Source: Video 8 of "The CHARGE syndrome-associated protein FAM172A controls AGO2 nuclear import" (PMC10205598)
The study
The authors ask how FAM172A, which carries a nuclear localization signal, relates to the small RNA-binding protein AGO2 and its location in the cell. They use mouse embryonic fibroblasts, patient-derived cells and transfected Neuro2a (N2a) mouse neuroblasts.

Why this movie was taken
It belongs to a test of whether FAM172A can pair with itself and how such pairs distribute in the cell. Living N2a cells carry two FAM172A fusions, one with the N-terminal and one with the C-terminal half of Venus (a yellow fluorescent protein). Fluorescence (shown green) appears only where the two halves come together (bimolecular fluorescence complementation, BiFC). Cells were exposed to ivermectin (5 µM), an inhibitor of importin-α/β; a companion movie has no ivermectin. Single panel, confocal; no nuclear stain, clock or scale bar is visible in the supplied frames. The paper states 5 h of recording, one image every 20 min, but the file has 19 frames, so exact timing is unsure.

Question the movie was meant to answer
How is the signal distributed between nucleus and cytoplasm during ivermectin exposure, and does this change over time?

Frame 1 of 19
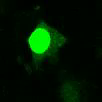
In this N2a neuroblast, paired FAM172A is already concentrated in what is almost certainly the nucleus: Venus fluorescence fills a smooth, sharp-edged oval, set to one side of the cell, while the surrounding cytoplasm, drawn out into short corners, carries only a weak signal. No nuclear stain confirms this, but the shape and abrupt border fit a nuclear envelope holding the protein in. A second, faint profile nearby is evenly bright and about as large as this nucleus, so it may itself be the nucleus of a cell that expresses less or lies out of focus, rather than a whole cell with diffuse signal.

Venus halves fluoresce only when two FAM172A copies bring them together, so unpaired protein is invisible. Such pairs should be too large to diffuse freely through nuclear pores. Normally, importin-α reads a nuclear localization signal, importin-β carries the complex through the pore, and RanGTP releases it inside. Ivermectin should block this entry, testing whether nuclear FAM172A depends on continuing import.

Blocking import does not itself empty a nucleus; that also needs export, leakage or breakdown. Reassembled fluorescent proteins of the GFP family are typically irreversible [PMC6597557], so existing pairs may report movement better than separation. The nuclear signal looks saturated, so early losses could be hidden, and the cytoplasm may be the more sensitive readout. One frame cannot show whether the drug has begun to act.

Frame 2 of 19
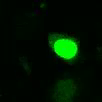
Paired FAM172A stays in the nucleus while the cell itself moves. The nucleus has travelled about its own width, whereas the faint neighbour shifted much less and in a different direction, so stage drift alone cannot explain it. The nucleus has also changed place within the cell: cytoplasm that lay ahead of it now lies mostly behind, and the nuclear long axis has turned. N2a cells crawl by actin-based protrusion and contraction, and the cytoskeleton can pull or push the nucleus through the cell body; that is probably what happened here, though no cytoskeletal marker shows it.

The cell has become more compact, probably because it withdrew its corners, although a change in focus could contribute. The cytoplasm is still dim and the nuclear border sharp, so the envelope seems to have held its contents through the move. There is no clear release of pairs into the cytoplasm yet, but saturation still hides modest nuclear losses.

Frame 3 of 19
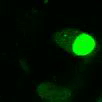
The nucleus keeps its paired FAM172A as the neuroblast continues to migrate. It has advanced most of its own width again and turned, while a dim elongated cell nearby has barely moved, so this is real cell movement. The nucleus now sits at one end, with most of the visible cytoplasm stretched out behind it. Actomyosin squeezing from the rear or microtubule motors pulling on the envelope could hold it there. The cell has lengthened again, so the compact shape in the last frame was a passing phase of crawling rather than lasting withdrawal.

The trailing cytoplasm looks grainy, with one brighter spot. This could be FAM172A pairs on vesicles or in small clusters, but autofluorescent lysosomes or a new focal plane could look the same. More cytoplasm is visible, yet it remains far dimmer than the nucleus, whose border is still sharp, so redistribution is not established. The faint neighbour has changed from a compact shape to an elongated one, still without a strong nuclear peak.

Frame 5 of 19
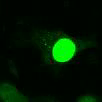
The neuroblast has reversed direction and spread out while its nucleus kept the paired FAM172A. Part of the displacement is drift, because two dim neighbours shift the same way, but the bright cell moves beyond that, toward what I called its trailing side. That label described only a temporary polarity. Cytoplasm now lies on both sides of the nucleus, tapering into a faint process opposite the main cytoplasm, though an underlying neighbour could contribute. Such switching is common in weakly polarised crawling cells, where competing protrusions take turns pulling.

The cytoplasm looks dimmer and wider, probably because the cell has flattened, leaving less protein in each optical section; refocusing could do the same. This weakens any case for early cytoplasmic build-up. The brightest spot persists and stays at a similar distance from the nucleus, so it is probably a real structure carried with the cell, perhaps a lysosome or a FAM172A cluster. The saturated nucleus still has a sharp border.

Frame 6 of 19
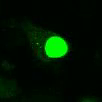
The neuroblast has become one-sided again, with paired FAM172A still held in its nucleus. Its cytoplasm now tapers into a single broad extension, and the faint process on the opposite side is no longer visible. The cell may have withdrawn that process as one protrusion won out, but if it belonged to an underlying neighbour, that neighbour may simply have moved or left focus. The nucleus shifts toward the extension, but two dim neighbours on that side move by a similar amount, so this step is weak evidence for crawling.

The nucleus has flattened along one side, probably under cytoskeletal or adhesive forces, though rotation or a new optical section could also reshape its outline. Its border stays sharp, giving no sign of rupture.

The cytoplasm is slightly brighter where it has gathered, most simply because the cell is thicker there; a small release of pairs remains possible but unproven. Two spots keep nearly the same spacing and distance from the nucleus, supporting real cytoplasmic structures.

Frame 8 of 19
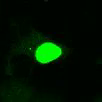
The nucleus is being reshaped and carried toward the main cytoplasm, yet it keeps its paired FAM172A. It first moved sideways while staying rounded. It then shifted by a sizeable fraction of its width and stretched into a blunt teardrop, with the narrower end trailing. The neighbours do not share this last step, so the cell itself probably moved. A nucleus pulled from the front, or squeezed from behind by actomyosin, could taper this way, though rotation or a new optical section could contribute.

The brightest cytoplasmic spot made much the same move and stayed near the nucleus, as expected of a structure carried with the cell body. Its companion is no longer clear.

The cytoplasm has gone from a long, narrow extension to a broader, dimmer fan, with a faint fringe beyond the nuclear tip. It probably flattened as it spread. The slight brightening in the previous note has not built up, which weakens the case for released pairs. The nuclear border remains sharp, so ivermectin has produced no visible redistribution so far.

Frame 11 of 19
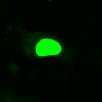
The nucleus is deforming along one side while keeping its paired FAM172A. That side first dents inward, making the nucleus bean-shaped, then fills out, and finally flattens as the long axis turns and the nucleus becomes dome-shaped. The flattened face appears to turn with it. A section through a smoothly convex nucleus cannot show a dent, so a change of focus alone does not explain the sequence. Actomyosin bundles, the cell cortex or an unlabelled neighbour could be pressing there, where little cytoplasm is visible, though a scan shift could exaggerate the final straight edge. The earlier teardrop now fits local pressing on this side at least as well as pulling from the front.

The largest sideways step of the nucleus is shared by the dim neighbours and is drift; what remains is small and changes direction, so the cell has paused rather than migrated. The bright cytoplasmic spot drops to a few faint grains within the first interval, probably by dispersing or leaving focus. The nuclear profile also becomes about a tenth smaller, through compression or a different optical section.

Even under this deformation the nuclear border stays sharp and the cytoplasm dim: there is no sign of envelope rupture or ivermectin-driven redistribution, although saturation could still hide modest nuclear loss.

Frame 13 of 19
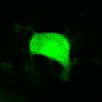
Paired FAM172A has abruptly spread from the nucleus through most of the cell body. The nucleus was still sharp-edged and dome-shaped one frame earlier; in a single interval the bright area grows about two and a half times and its outline no longer follows a nucleus. Dim neighbours keep their brightness, so the change belongs to this cell. The displayed total rises by about 70%, as expected when pairs hidden above the display ceiling spread into a larger area. New pairing is less likely to act so fast, because split GFP-family reporters mature slowly [PMC6597557].

A brighter zone of about nuclear size remains close to where the nucleus was, against a grainy periphery about a fifth dimmer. It could be a leaky or ruptured nucleus that still holds some pairs, or simply the thickest part of the cell.

Blocked import alone should fill the cytoplasm gradually, so some sudden opening of the nuclear barrier is probable: envelope rupture, drug damage, early cell death or mitotic breakdown. Mitotic rounding is not evident, because the cell is angular, carries a tail and fine strands at its corners, and is no smaller than its earlier visible outline.

The concave edge and tail curve around a dark, rounded space, perhaps an unlabelled neighbour, which would fit pressure on that side. Re-entry of pairs into a recognisable nucleus would test import more directly than retention did.

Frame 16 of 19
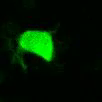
The neuroblast first stretches and then contracts, with paired FAM172A still spread through its body and no sharp nuclear border returning. At first the body keeps its size while two tails flank the dark space and the corners look anchored. Both tails then thin or retract, leaving faint strands, and the bright body shrinks by about a fifth into a smoother wedge. Loss of adhesions under actomyosin tension probably drives this. The signal becomes more even, chiefly because the dimmer periphery brightens slightly: the same pairs may occupy a thicker, smaller cell, or more of them may have left the nucleus. The brighter zone persists near the wedge's point with less contrast, so it does not identify a surviving nucleus.

Mitotic rounding is not seen, and no division, chromosome-shaped exclusion or daughter nucleus is visible over three intervals. Mitotic delay, nuclear rupture or stress-induced contraction must therefore stay open; there is no obvious blebbing of the kind that would favour death. The concave edge, which I attributed to a neighbour, could equally be a free edge pulled taut between anchored corners. Until a nucleus is recognisable, the missing nuclear accumulation cannot be credited to ivermectin blocking import.

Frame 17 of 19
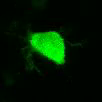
Paired FAM172A remains spread through the contracted cell body, and no nucleus has clearly regained it. Nearly all of the displacement is drift, since the dim neighbours shift in the same direction by a similar amount. The body is no smaller than before, so the contraction has paused.

The concave edge has straightened into a steeper, more pointed wedge, which fits a free edge under tension as well as a neighbour giving way. Thin, branched strands now reach out on both sides. They are probably retraction fibres or remnants of withdrawn processes, made clearer by a slight change of focus.

The pointed end stays brightest and the opposite side is more mottled, which may reflect uneven thickness or a surviving nucleus at that end, as neither zone has a sharp nuclear border. The cell is still angular and undivided after several intervals, which argues against uncomplicated mitosis. Mitotic delay, nuclear rupture and stress-induced contraction all remain possible, so the loss of nuclear retention is still not specific evidence for blocked import.

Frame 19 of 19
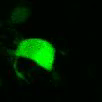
The neuroblast may be showing its nucleus again, but paired FAM172A no longer sits almost exclusively inside it. The brighter zone near the pointed end, present in weaker form since the signal spread, becomes rounder and better bounded over these two intervals. It is now about 30% brighter than the grainy cytoplasm around it, and saturation may hide part of the difference. This could be a nucleus that survived and now stands out as its surroundings dim, or one that resealed and is regaining pairs; local thickness or focus remains possible.

The anchored corners first stretch into tails, one of which thins into a curved strand, while the opposite edge domes outward. The body itself hardly changes size. Cortical tension and partial loss of adhesion probably explain this; much of the displacement is drift.

Over the movie, pairs went from strongly nuclear to widespread after an abrupt mid-movie change. The cytoplasmic signal that persists fits impaired import, but this tense, undivided cell cannot separate that from stress or envelope failure. Two cells in the ivermectin-free companion keep their pairs nuclear throughout, which makes a drug effect plausible without proving its route.

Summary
FAM172A copies that pair rebuild Venus, so the signal reports where pairs are, not unpaired protein. Importin-α/β normally carries proteins with a nuclear localization signal into the nucleus, and the envelope then helps retain large complexes. Ivermectin blocks that entry.

Timing is approximate: 20 min per frame, or about 17 min if 19 frames span 5 h. From frame 1 to 12 (roughly the first 3–3.7 h), one N2a cell kept its pairs in a sharp-edged, presumed nucleus. The cytoplasm stayed dim and, if anything, faded. Meanwhile the cell crawled, reversed and spread, and its nucleus was tapered (frame 8) and dented (by frame 11) without visible leakage. Between frames 12 and 13 (about 3–4 h), pairs appeared through most of the cell body within one interval, while dim neighbours kept their brightness. A brighter, nucleus-sized zone remained. The cell contracted by about a fifth only afterwards (frames 14 to 16), into a wedge, and never visibly divided. By frame 19 (5–6 h) the brighter zone was rounder and about 30% brighter than its surroundings, which suggests a nucleus within strongly labelled cytoplasm.

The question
This movie answers it partly. Paired FAM172A is strongly nuclear at first (frames 1, 5 and 8), then distributed through nucleus and cytoplasm, or through a cell whose nucleus cannot be clearly distinguished (frames 13, 16 and 19). The distribution does change, abruptly rather than gradually. In the ivermectin-free companion, two cells keep their signal nuclear in all 19 frames while their cytoplasm dims, so the spread is not simply what happens during recording.

The late cytoplasmic signal is consistent with impaired import, but does not prove it. Blocked import alone does not release existing nuclear pairs, and no slow cytoplasmic build-up came first, so envelope failure, mitotic delay or stress could explain the change. Saturation hides modest nuclear losses, no nuclear stain marks the boundary, and only one bright treated cell is followed against two control cells that are dimmer.

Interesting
1. The spread took one interval and came before most of the contraction. It could mean nuclear rupture, drug stress or, less likely in this angular cell, envelope breakdown at stalled mitosis. In human SH-SY5Y neuroblastoma cells, 5 µM ivermectin lowered viability to about 70% after 24 h [PMC9137967], so toxicity is possible but not proven here. I am confident of the order, but unsure of the cause. DNA and lamin markers, an inert nuclear reporter and a viability dye would separate these; if the inert reporter also escaped, the barrier itself failed.

2. The nucleus deformed between frames 8 and 11 without visible leakage, so deformation alone did not immediately open it, although earlier strain could have weakened it. Nuclei in the ivermectin-free companion also become dented and keep their signal, so denting is not specific to the drug. I am fairly sure of the deformation and unsure of any link to the later spread. Actin and lamin imaging, with myosin inhibition, would test that link.

3. Dim neighbours appear as even, roughly nucleus-sized ovals. They may be nuclei of cells that express less or lie out of focus, as the dim cell in the companion appears to be, rather than cells with diffuse pairs. My confidence is moderate. Z-stacks with a nuclear stain and an expression marker, plus a BiFC control with a pairing-deficient mutant, would test whether expression level changes where pairs sit.

